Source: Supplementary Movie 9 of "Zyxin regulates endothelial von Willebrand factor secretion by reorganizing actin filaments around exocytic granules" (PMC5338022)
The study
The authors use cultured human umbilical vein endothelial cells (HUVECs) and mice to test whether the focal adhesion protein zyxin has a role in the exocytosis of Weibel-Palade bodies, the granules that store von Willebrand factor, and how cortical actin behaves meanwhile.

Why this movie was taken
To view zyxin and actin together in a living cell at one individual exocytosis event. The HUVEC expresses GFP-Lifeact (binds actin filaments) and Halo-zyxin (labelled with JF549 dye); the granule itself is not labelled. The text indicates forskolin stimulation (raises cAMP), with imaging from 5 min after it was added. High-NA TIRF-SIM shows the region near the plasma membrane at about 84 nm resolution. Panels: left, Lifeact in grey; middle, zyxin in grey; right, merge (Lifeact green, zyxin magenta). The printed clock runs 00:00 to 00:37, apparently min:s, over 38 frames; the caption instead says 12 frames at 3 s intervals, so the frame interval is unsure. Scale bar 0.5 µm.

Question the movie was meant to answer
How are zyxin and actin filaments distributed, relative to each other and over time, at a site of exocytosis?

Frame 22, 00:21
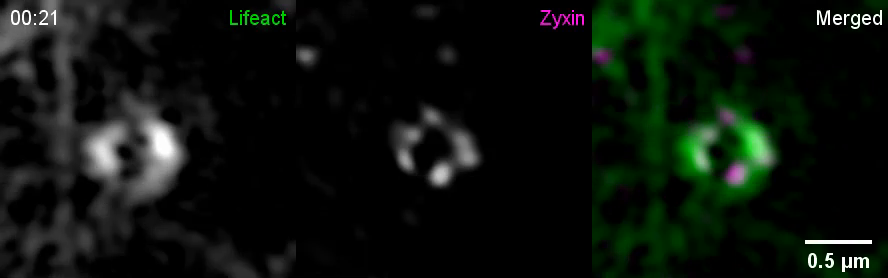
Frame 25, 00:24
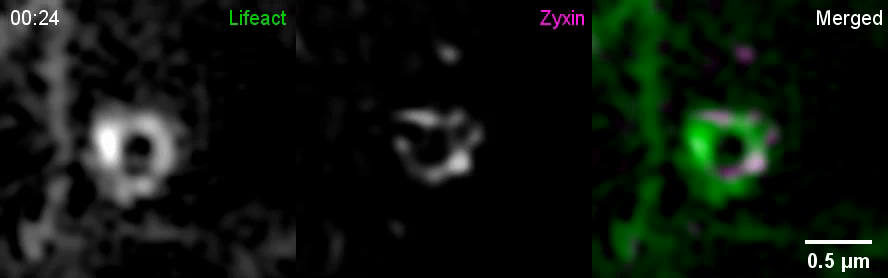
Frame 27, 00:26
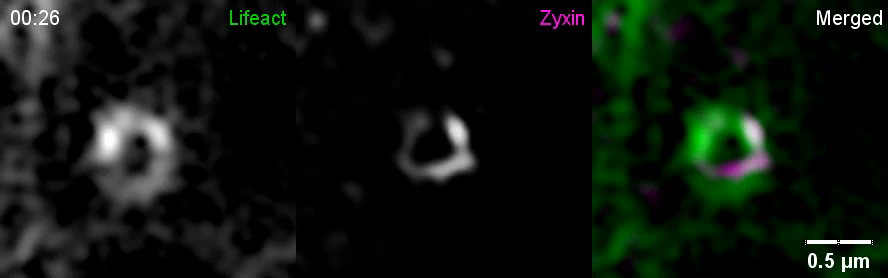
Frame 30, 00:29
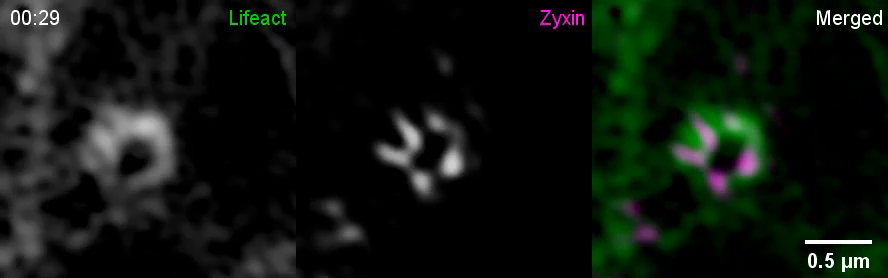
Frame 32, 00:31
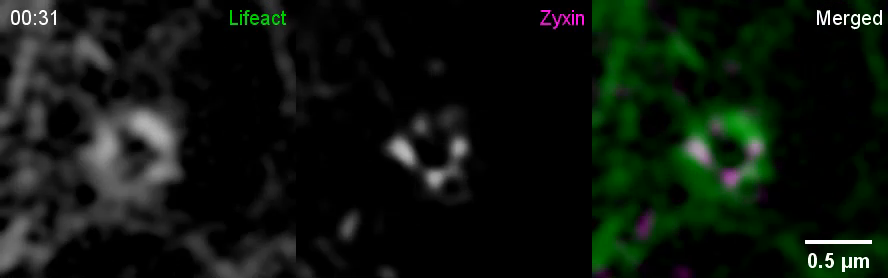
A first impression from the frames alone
Zyxin spokes appear while the filament bundle separates from a stationary coat. Frames: between about 00:24 and 00:31 the main filament bundle ends up roughly 0.3 µm farther from the coat, which stays in place. Thin strands span the gap at 00:27–00:28. Two zyxin spokes point toward the bundle at 00:29, one short spur remains at 00:30, and it is gone by 00:31. A smaller outward zyxin spike is on the same side at 00:19–00:20. Established: zyxin is recruited to strained actin filaments. Inference: the spokes may be brief load-bearing links that are stretched and then lost as the bundle pulls away. The earlier notes saw the spokes but did not link them to the bundle's retreat. The spokes are close to the resolution limit, and the bundle may have been replaced by another one and not have moved.

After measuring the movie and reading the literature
Brief zyxin spurs don't reach the retreating bundle
In one filmed secretion event, the adhesion protein zyxin briefly forms two outward spurs on its actin coat while a nearby actin bundle moves away, but the spurs appear after most of that movement and do not visibly reach the bundle, so the film does not support them being stretched links.

The first reader saw zyxin spokes pointing from an actin-coated secretion site towards a long actin bundle as it moved away, and proposed stretched links that were then lost. This rests on one event, and no other opened movie shows zyxin and actin together. No repeat or perturbation test was possible.

Both elements are in the pixels. The bundle ridge, averaged over five bands, moves 0.22 µm away between frames 24 and 32 and 0.29 µm by frame 38, while the coat and a zyxin spot stay put. In the upper rows this looks like sliding; beside the coat it could be a handover between filaments. The lower spoke sits at the same place in frames 30 and 31, with a precursor at 29 and a knob at 32; the upper spoke is in one frame. Both are only as wide as the resolution limit.

The proposed relation is not supported. Timing: three quarters of the frame 24-32 movement is done by frame 28, with almost no outward zyxin on the left at frames 26-28. The spokes appear at frames 29-30, when the bundle is static. Geometry: they end about at the coat's own Lifeact edge, and zyxin is zero over the remaining 0.3-0.45 µm. Direction: strong outward zyxin occurs in 11 of 38 frames, only 2 on the bundle side; the brightest and longest faces away.

Some measurements speak the other way. The left-side maximum of the movie does fall within the retreat. A slip of about 50 nm, below resolution, coincides with spoke loss. The correlation with retreat speed is weakly positive (0.26, p 0.18) and 0.43 when zyxin lags by five frames, though without a clear peak. The right-hand counts are inflated by a fixed centre, and successive frames are not independent. A delayed strain response therefore remains possible but unlikely.

The simplest reading, inferred, is that coat zyxin rearranges from frame to frame and briefly extended through a widened wall. Reconstruction noise may contribute, especially to the one-frame spoke; a reviewer flagged waffle patterns.

In the parts examined the paper does not describe spokes or bundle retreat. It describes bundles curving in and merging, and reviewers asked for unsupported mechanical wording to be removed. Zyxin at strained filaments, and zyxin bridges that fail in vitro, are known at micrometre scale. "Not real" in the score refers to the claimed coupling; the spurs and the bundle shift are each visible.

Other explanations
1. Strained links between coat and bundle (about 12%). FOR: bundle-side spurs occur during the overall frame 24-38 retreat; the small slip at frames 30-32 coincides with their loss; zyxin accumulates at strained actin within seconds (established), so a delay is possible. AGAINST: spurs follow 75% of the frame 24-32 movement; no zyxin spans the gap; rank correlation with retreat speed 0.26 (p 0.18, 29 autocorrelated frames) and with distance -0.03. The speed correlation is weakly positive, so it does not refute a link.
2. SIM reconstruction or motion artefact (about 15%, higher for the one-frame upper spoke). FOR: resolution-limited width; a reviewer noted waffle patterns, which the authors put down to low signal late in recordings. AGAINST: the lower spur repeats at the same place in frames 30 and 31 and exceeds background.
3. Coat disassembly or filament splaying (about 8%). FOR: Lifeact falls from display-clipped at frames 17 and 19-28 to about 180-200 at frames 29-32. AGAINST: no granule channel to stage the event; display scaling unknown.
Separately, the bundle may be partly replaced and not moved (about 30%).

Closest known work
Nearest: PMC11118565 (opened, passages): in vitro zyxin bridges between broken actin filaments, mean 1.8 µm, with faster filament gliding after bridge loss. Same idea of a zyxin link that fails; here nothing is seen spanning the gap, so nothing is left as an established new result.
PMC5338022 (source, opened): zyxin on the coat; no spokes or tension test.
PMC3749209 (opened, passages): zyxin and paxillin at stress-fibre strain sites 2-5 µm long, zyxin within seconds; larger scale, measured elongation, no exocytosis.
PMC6858452 (opened, passages): podosome cores radiate filaments that position vinculin and zyxin; similar geometry, different structure.
PMC8794916 (opened, keyword passages): actin rings at Weibel-Palade bodies via Spire1 and MyoVc; zyxin only in a reference title.
PMC13200706 (opened, keyword passages): β-PIX and exocytic actin rings; cites the zyxin paper; no radial zyxin in those passages.
PMC6166140 and PMC4359923 (abstracts in search only, not opened): actin rings or coats on granules; no zyxin spokes there.

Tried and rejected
Stage drift: rejected by the stationary coat and zyxin spot. Zyxin/merge misregistration: best correlation at zero shift; this does not test optical offset between colours. Repeated frames: none. Saturation: zyxin not clipped in frames 24-38, but clipped at 15 and 23. Lagged correlation of left zyxin with retreat speed over -5 to +5 frames: 0.43 at +5 (zyxin later), 0.37 at -1, 0.26 at 0, no clear peak; the +5 value fits a delayed response but is one of 11 lags in an autocorrelated series. A circle fit to zyxin failed in several frames, so radial measures use a fixed centre; a per-frame coat-edge direction test was not run. Fig. 3c could not be matched computationally because figures are not in the sandbox. Movie 7 (zyxin knockdown) shows no obvious actin coat in the frames viewed and has no zyxin channel, so it is no control.

